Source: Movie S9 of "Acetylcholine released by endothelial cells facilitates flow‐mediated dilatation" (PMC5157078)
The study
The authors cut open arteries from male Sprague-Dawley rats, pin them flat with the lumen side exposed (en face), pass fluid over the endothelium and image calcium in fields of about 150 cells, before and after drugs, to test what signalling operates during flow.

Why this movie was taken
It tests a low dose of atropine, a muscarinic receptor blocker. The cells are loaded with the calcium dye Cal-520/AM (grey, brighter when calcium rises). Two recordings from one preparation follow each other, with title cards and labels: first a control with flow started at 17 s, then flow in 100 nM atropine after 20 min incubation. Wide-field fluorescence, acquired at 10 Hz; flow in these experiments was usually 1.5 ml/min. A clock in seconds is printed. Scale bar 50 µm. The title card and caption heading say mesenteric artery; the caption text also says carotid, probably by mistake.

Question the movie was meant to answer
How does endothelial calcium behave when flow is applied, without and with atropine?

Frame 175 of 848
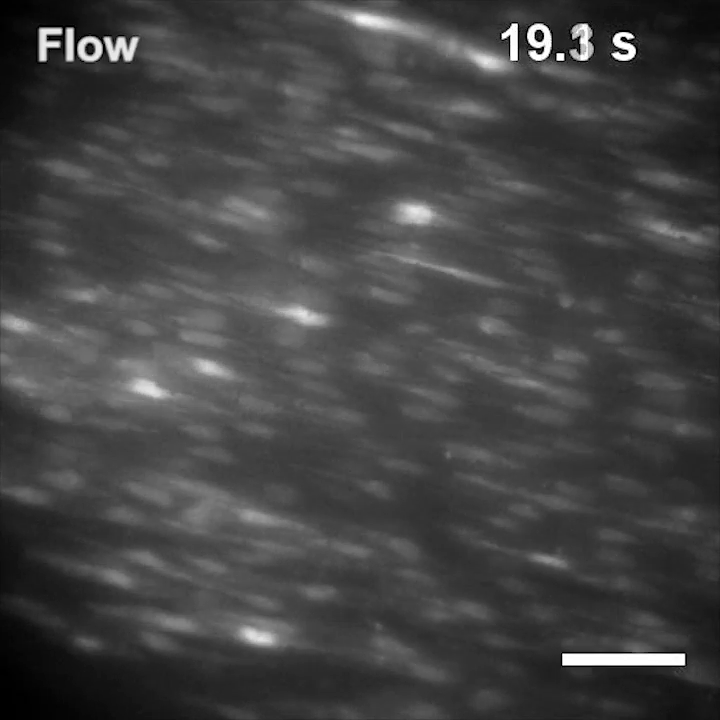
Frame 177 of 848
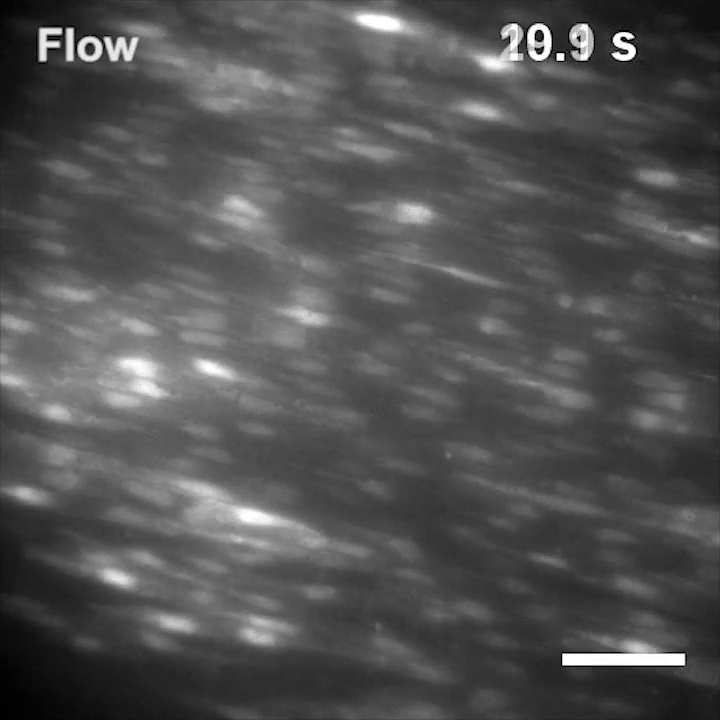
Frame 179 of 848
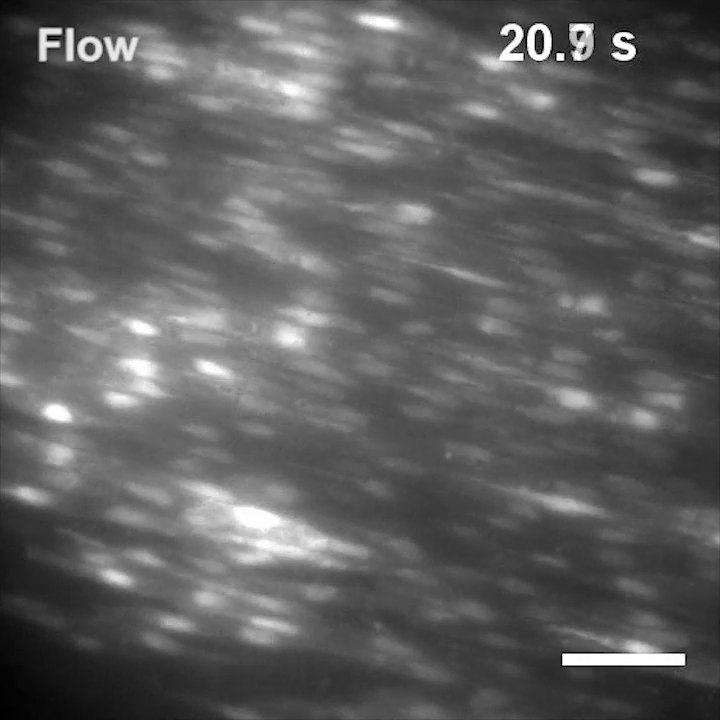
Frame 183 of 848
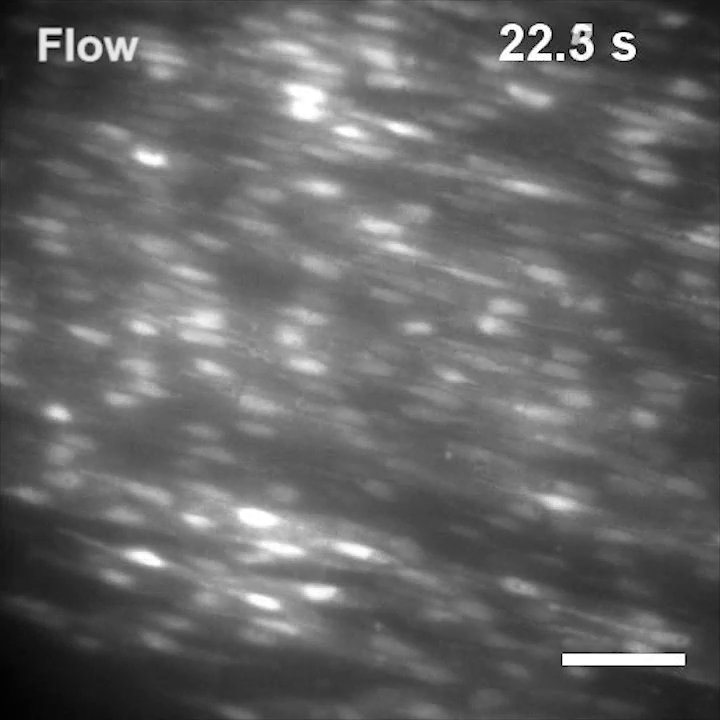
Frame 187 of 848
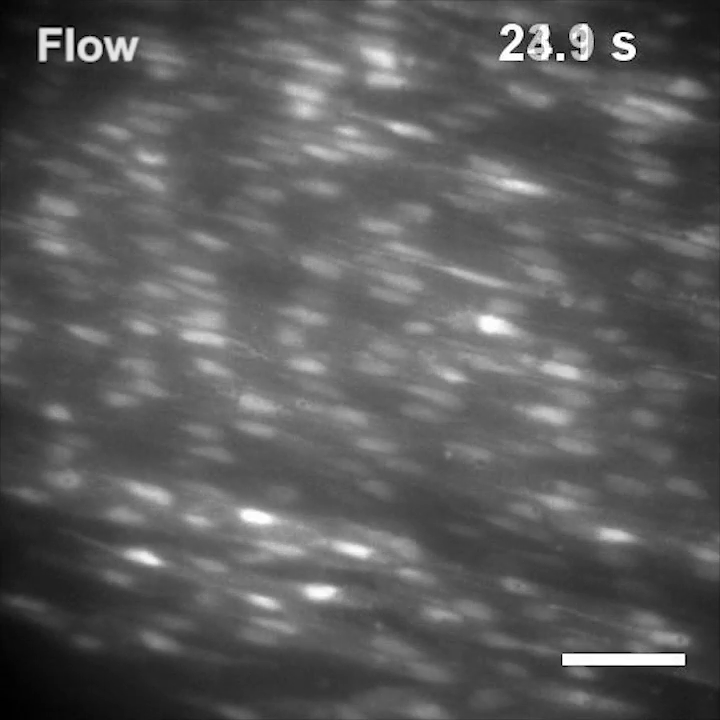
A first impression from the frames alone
Even the fastest flow responders need muscarinic receptors, which leaves little time for transmitter release. Frames: in the control two separated cells brighten within about 0.5 s of marked flow onset and a dozen or so stand out by about 19 s. In atropine no comparable early set appears, although the sheet is displaced similarly. Inference: purely mechanical first responders should have survived, and few or none do. Release, diffusion, Gq, IP3 and store opening would have to fit within roughly half a second, or these cells are primed by basal acetylcholine or IP3. A less usual option is that flow activates the muscarinic receptor without ligand. Other Gq receptors can be activated by membrane stress, and atropine can act as an inverse agonist. Real flow onset relative to the label is the main uncertainty.

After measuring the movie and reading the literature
Atropine quiets the first flow-responding artery cells
In one mesenteric artery, the 13 spots (about 10 cells) that lit up first when flow began gave almost no response at flow onset under atropine, but the movie cannot show how quickly they respond to flow.

First, what could not be tested: there is no flow sensor, no tracer and no per-cell acetylcholinesterase data, and the frames are 0.8 s apart with blended images. The latency of the first cells, and whether they need the ligand, cannot be settled from this movie.

When fluid starts to move over the opened mesenteric artery, a few scattered endothelial cells brighten before the whole sheet follows. After registration and local background subtraction, 13 of 402 spots (about 10 cells) exceed 15% by frame 171, rising to 103 at 177. In atropine, 0 of those 13 pass 15% at flow onset and 12 stay at or below 8%, although the tissue is displaced almost identically. In the carotid movie S8, two controls share 32 of about 35 early spots, where chance predicts 5, and 0 of 36 respond in atropine. So in these two preparations the early cells depend on the muscarinic receptor, and in the carotid they have a stable identity.

The sheet is not wholly silent. Two of the 13 fire at other times in atropine, five other spots brighten around flow onset, and new activity there is several-fold above the later rate. A blurred glow at the left edge rises with the motion and fades over about 20 s. The paper says that local flow-induced signals persist in mesenteric artery, and Fig 15E-F plots them.

The claim that little time is left for transmitter release is not shown. Motion first exceeds 0.1 px 2.4-3.2 s before the labels, which would leave ample time. Yet the steep jump in motion coincides with the labels in both runs, which would leave about 0-1.6 s. Either could be the true start of flow. In other movies the label is unreliable: one S2 cell precedes it by about 2 s, and the two S8 controls differ. A motion lead above 0.1 px appears in only two of four other movies. Full Gq activation takes several hundred milliseconds, so a response after one second or more is plausible with released ligand.

The ligand-free reading is addressed in the source paper, which cites mechanosensitive Gq receptors and then finds that acetylcholinesterase leaves 0.06 of the response; synthesis and transporter blockers reduce it. Some arteries keep a small residue in acetylcholinesterase, and these averages cannot follow the earliest cells.

The result is therefore an ordinary, finer-grained view of a published block. Decisive tests: raw 10 Hz data with beads, first-responder tracking in acetylcholinesterase, and a neutral antagonist.

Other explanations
1) Ligand-free mechanical activation of the muscarinic receptor, blocked by atropine as inverse agonist. For: receptor-dependent; the paper cites mechanosensitive Gq receptors; short latency not excluded by the S9 motion jump. Against: acetylcholinesterase abolishes or nearly abolishes the response, synthesis and transporter blockers reduce it. No neutral-antagonist test exists. About 0.07.
2) Priming: basal acetylcholine or IP3 sets up early cells, a mechanical trigger tips them. For: neostigmine raises activity without flow, atropine lowers resting calcium, 14% of flow-wave origin area overlaps spontaneous sites. Against: nothing decisive; pre-flow activity of the early S9 spots was not tested separately. About 0.2, as a contributor alongside the main explanation.
3) Run-down, bleaching or weaker flow in the later run. For: atropine always last; resting signal ~10% lower. Against: matching displacement, repeat controls in S8, TTX, vesamicol and apyrase about 1.0 of control. About 0.05.
4) Failed detection in atropine. Against: other cells are seen firing there. About 0.01.

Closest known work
Nearest: PMC5157078 (source, opened): same block by atropine, residual local signals stated, ligand-free option tested. What is left as new is only a per-cell count of the earliest responders, and the motion/label timing. PMC4836367 (opened): added acetylcholine activates initiating cells in a repeatable pattern in pressurised carotid; same idea of fixed first responders, but no flow. PMC3129320 (opened): full Gq activation takes several hundred milliseconds; histamine receptor in cell lines. PMC4385995 (opened): shear calcium in cultured lymphatic endothelium peaks in 100-200 s; no muscarinic test. PMC10403497 (listing only): ligand-free mechanical AT1 activation, simulation. PMC6297820 (listing only): shear-evoked ATP release in cultured cells.

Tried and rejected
Raw F/F0 without local background gave 25-46 atropine spots above 5-8%, mostly the glow; replaced by local subtraction. Left-to-right onset gradient: R2 0.11 raw, 0.015 local, too weak for a front. Focus as flow marker: sharpness flat until calcium rises. Movement artefact as the source of early cells: equal displacement in atropine gives none. Motion lead as a general marker: holds at 0.1 px in only 2 of 4 other movies. My first claim that the timing argument is refuted: withdrawn, because the label and the motion jump coincide in S9. Two searches found no paper on ligand-free muscarinic flow sensing.

